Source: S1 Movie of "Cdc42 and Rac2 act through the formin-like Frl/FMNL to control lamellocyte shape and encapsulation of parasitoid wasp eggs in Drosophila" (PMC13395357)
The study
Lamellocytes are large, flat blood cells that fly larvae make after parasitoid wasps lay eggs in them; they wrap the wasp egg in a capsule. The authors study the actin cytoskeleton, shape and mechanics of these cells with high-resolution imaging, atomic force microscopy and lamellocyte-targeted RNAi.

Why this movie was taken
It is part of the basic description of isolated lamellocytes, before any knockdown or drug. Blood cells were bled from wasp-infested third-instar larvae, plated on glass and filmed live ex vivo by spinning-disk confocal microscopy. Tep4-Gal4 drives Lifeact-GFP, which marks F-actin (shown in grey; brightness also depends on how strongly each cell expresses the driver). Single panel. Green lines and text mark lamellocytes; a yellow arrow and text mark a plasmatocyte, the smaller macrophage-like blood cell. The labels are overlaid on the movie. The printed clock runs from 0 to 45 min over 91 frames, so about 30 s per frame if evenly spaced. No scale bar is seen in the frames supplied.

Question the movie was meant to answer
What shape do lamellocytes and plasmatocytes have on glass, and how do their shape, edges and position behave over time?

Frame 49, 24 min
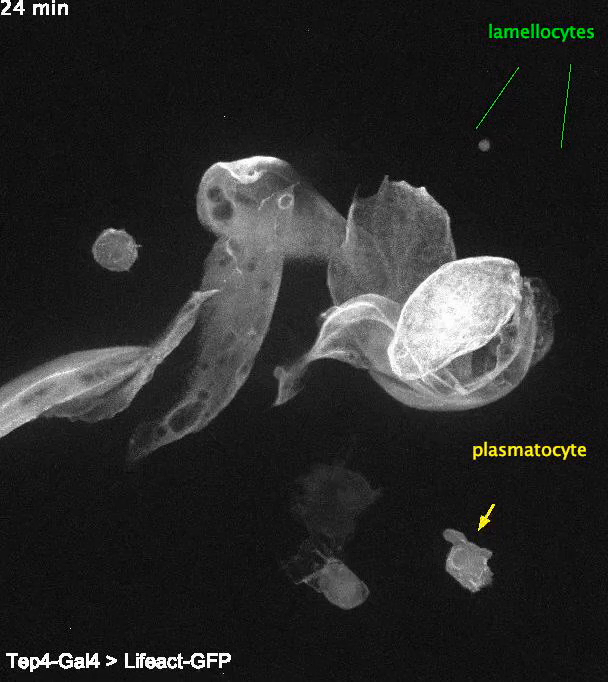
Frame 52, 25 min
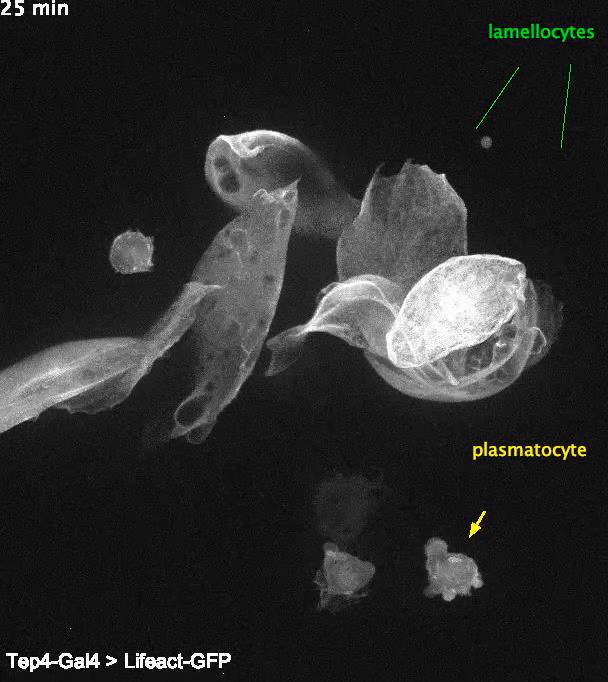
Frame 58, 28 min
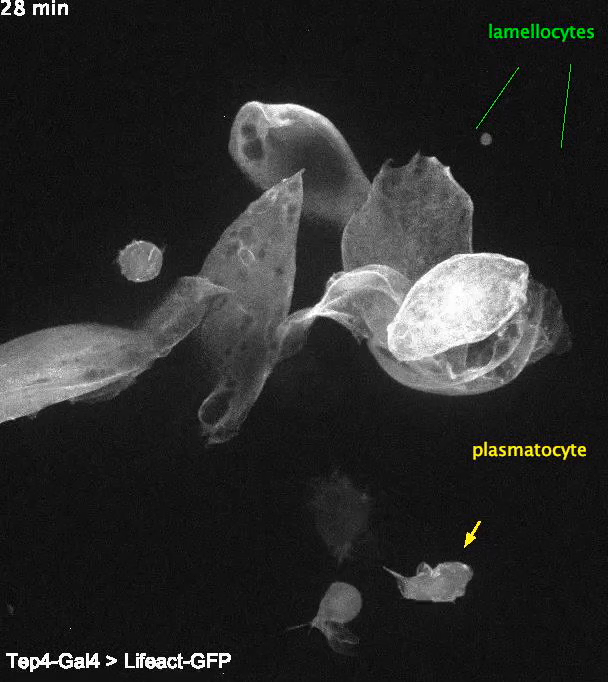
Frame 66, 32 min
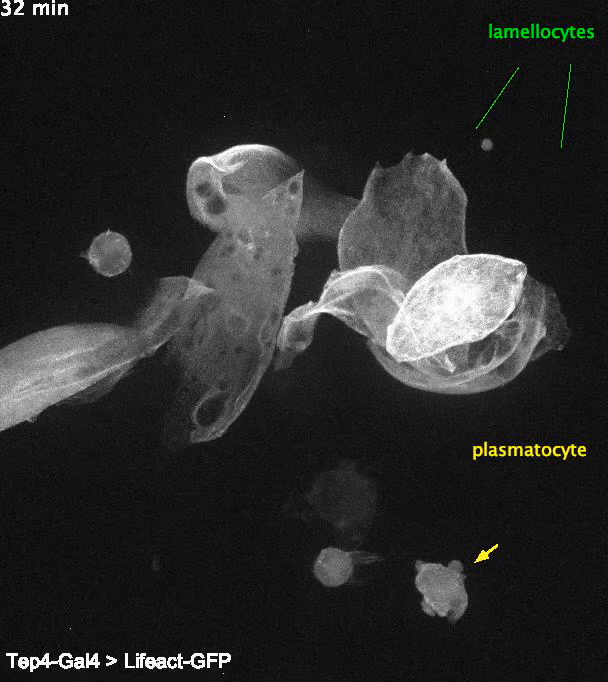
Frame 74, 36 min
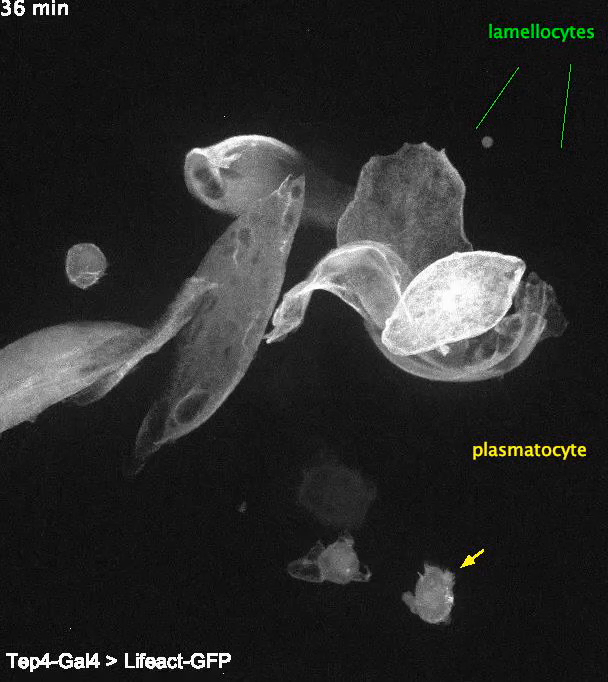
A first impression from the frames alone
Large Lifeact-rimmed oval keeps place and identity for many minutes inside a moving sheet. Seen: a Lifeact-poor oval with a bright rim stands out near the lower end from about frame 44. It persists while the end tapers, blunts, fades and reopens, and flattens to a slim ellipse or lines as the cell narrows around 80-82. Its persistence argues against a random fold. Inference: it could be an actin-coated vacuole or large endosome, a hole through the sheet with a purse-string rim, or the nucleus with a perinuclear actin shell. The through-hole option is not considered in the notes, and it would matter for a cell that must seal a capsule.

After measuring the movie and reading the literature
Long-lived actin-rimmed compartment in a fly lamellocyte
In one fly blood cell, a large oval space edged with actin kept about the same size and place for 18 minutes; it is most likely a fluid-filled vacuole, but no membrane or fluid dye was used to prove that.

Lamellocytes are thin sheets that seal around a wasp egg, so an actin-ringed opening in one would matter. The reader asked whether a dark, bright-rimmed oval near the end of one lamellocyte is a vacuole, a hole or the nucleus.

The deciding tests are missing. S1 has no membrane, DNA, lysosome or bath-fluid dye and no z-sections, and these files cannot supply them. What follows concerns one oval in one cell.

Seen: the oval is real, and can be followed from about frame 38 to 80 while the cell end tapers, fades and reopens. Over frames 43-79, about 18 minutes, 22 of 24 sampled fits followed it, with mean area 813 px2 and 6.4% variation. The two failures are frames where the sheet is out of focus. Fits outside this window are smaller, and bounded ellipse fits can understate variation. The oval looks longer when the cell is narrow, but cell width was not measured. After frame 80 it collapses into lines in a folded edge, which a fold would also do.

Measured against a hole: blur taken from the cell's own outer edge predicts that an open hole would read 8-12% of the sheet's signal. The oval exceeds this in 22 of 22 frames: 25-48%, or 14-39% against the hazier background. In five frames the latter value is 20% or less, and light from tilted sheet above or below is not modelled. A hole is disfavoured, not excluded.

The nucleus is unlikely: Lifeact-GFP is bright there in Fig 3M', and the oval is at the cell tip. A dim area in S4 could however be a nucleus.

Repeats are partial. One of five other movies, S4, has a long-lived dark oval with a partial rim. S3 has a dark round body for about 3 h 19 min but no rim peak, and a brighter interior. None has S1's complete sharp rim. Those two come from hopTum-l cells on concanavalin A, so they are not matched controls.

The paper does not mention the S1 oval, but describes vesicles with ring-like F-actin and arrows one ring from 1 to 7 hours in Fig 1E. That is the nearest known result. Lamellocytes also take up fluid-phase dextran, and venom-treated plasmatocytes show actin around vacuoles. I found nothing closer.

My reading, inferred: an actin-coated vacuole (about 62%), then a folded-edge pocket (22%), a hole (10%) or the nucleus (4%). What is new is small: one unreported example, in a wasp-induced cell on glass, with near-constant area. Bath dextran with z-sections would settle it.

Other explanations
(1) Pocket of a curled or folded margin, or an optical section through a dome: about 22%. For: this cell folds; a second edge-bounded dark area at the tip comes and goes (frames 40-48, 72-83); the oval disappears into a fold after 80. Against: fitted area holds in 22 of 24 frames while focus and tilt change. Untested: z-structure. (2) Through-hole with an actin rim: about 10%. For: complete rim, dark interior, margin over the blur prediction small in 5 of 22 frames; Fig 3C has two black rimless spots in one lamellocyte, which may be holes or vacuoles. Against: 22 of 22 frames above the prediction; no steady closing or widening in 18 min. (3) Nucleus: about 4%. Against: Lifeact-GFP is bright in the nucleus in Fig 3M' and apparently in S3/S7 cells; the oval is at the cell tip; a faint rounded patch lies mid-cell, not proven nuclear. For: a broad dim area in the S4 cell could be its nucleus, so brightness is not a universal rule; the GFP in Fig 3L' is a driver marker and is not evidence about Lifeact. (4) Noise or compression: about 2%; against, the oval is seen in many consecutive frames.

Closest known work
Nearest: PMC13395357 itself (opened, passages and Figs 1-3): same cell type, driver and reporter; actin-ringed vesicles, one ring arrowed for 6 h. What is left as new is only the unreported S1 example in a wasp-induced cell on plain glass, with its near-constant fitted area over about 18 min. PMC7349765 (opened, passages): actin around vacuoles in plasmatocytes exposed to ectoparasitoid venom; different cell type and treatment. PMC7605353 (opened, passages): lamellocytes take up fluid-phase dextran; no large live actin-coated vacuole in the passages read. PMC5490010 and PMC8590015 (search openings only, not opened): actomyosin cable around endothelial transcellular tunnels; actin at forming macropinosomes.

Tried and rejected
Nucleus: disfavoured by position and by Fig 3M'. Dark interior alone as proof of a hole: rejected after the blur prediction. Area series outside frames 43-79: not used, because fits before 43 slid onto the cell edge or the oval was edge-on; their smaller values are reported. The dark tip area in frames 28-36 was first taken for the same object and rejected by its position relative to the tip. S8's central ring as an exact repeat: rejected, its interior is not dark. S3 as a rimmed repeat: rejected, no rim peak in its radial profile. Small vacuoles as an intensity control: too small relative to blur.

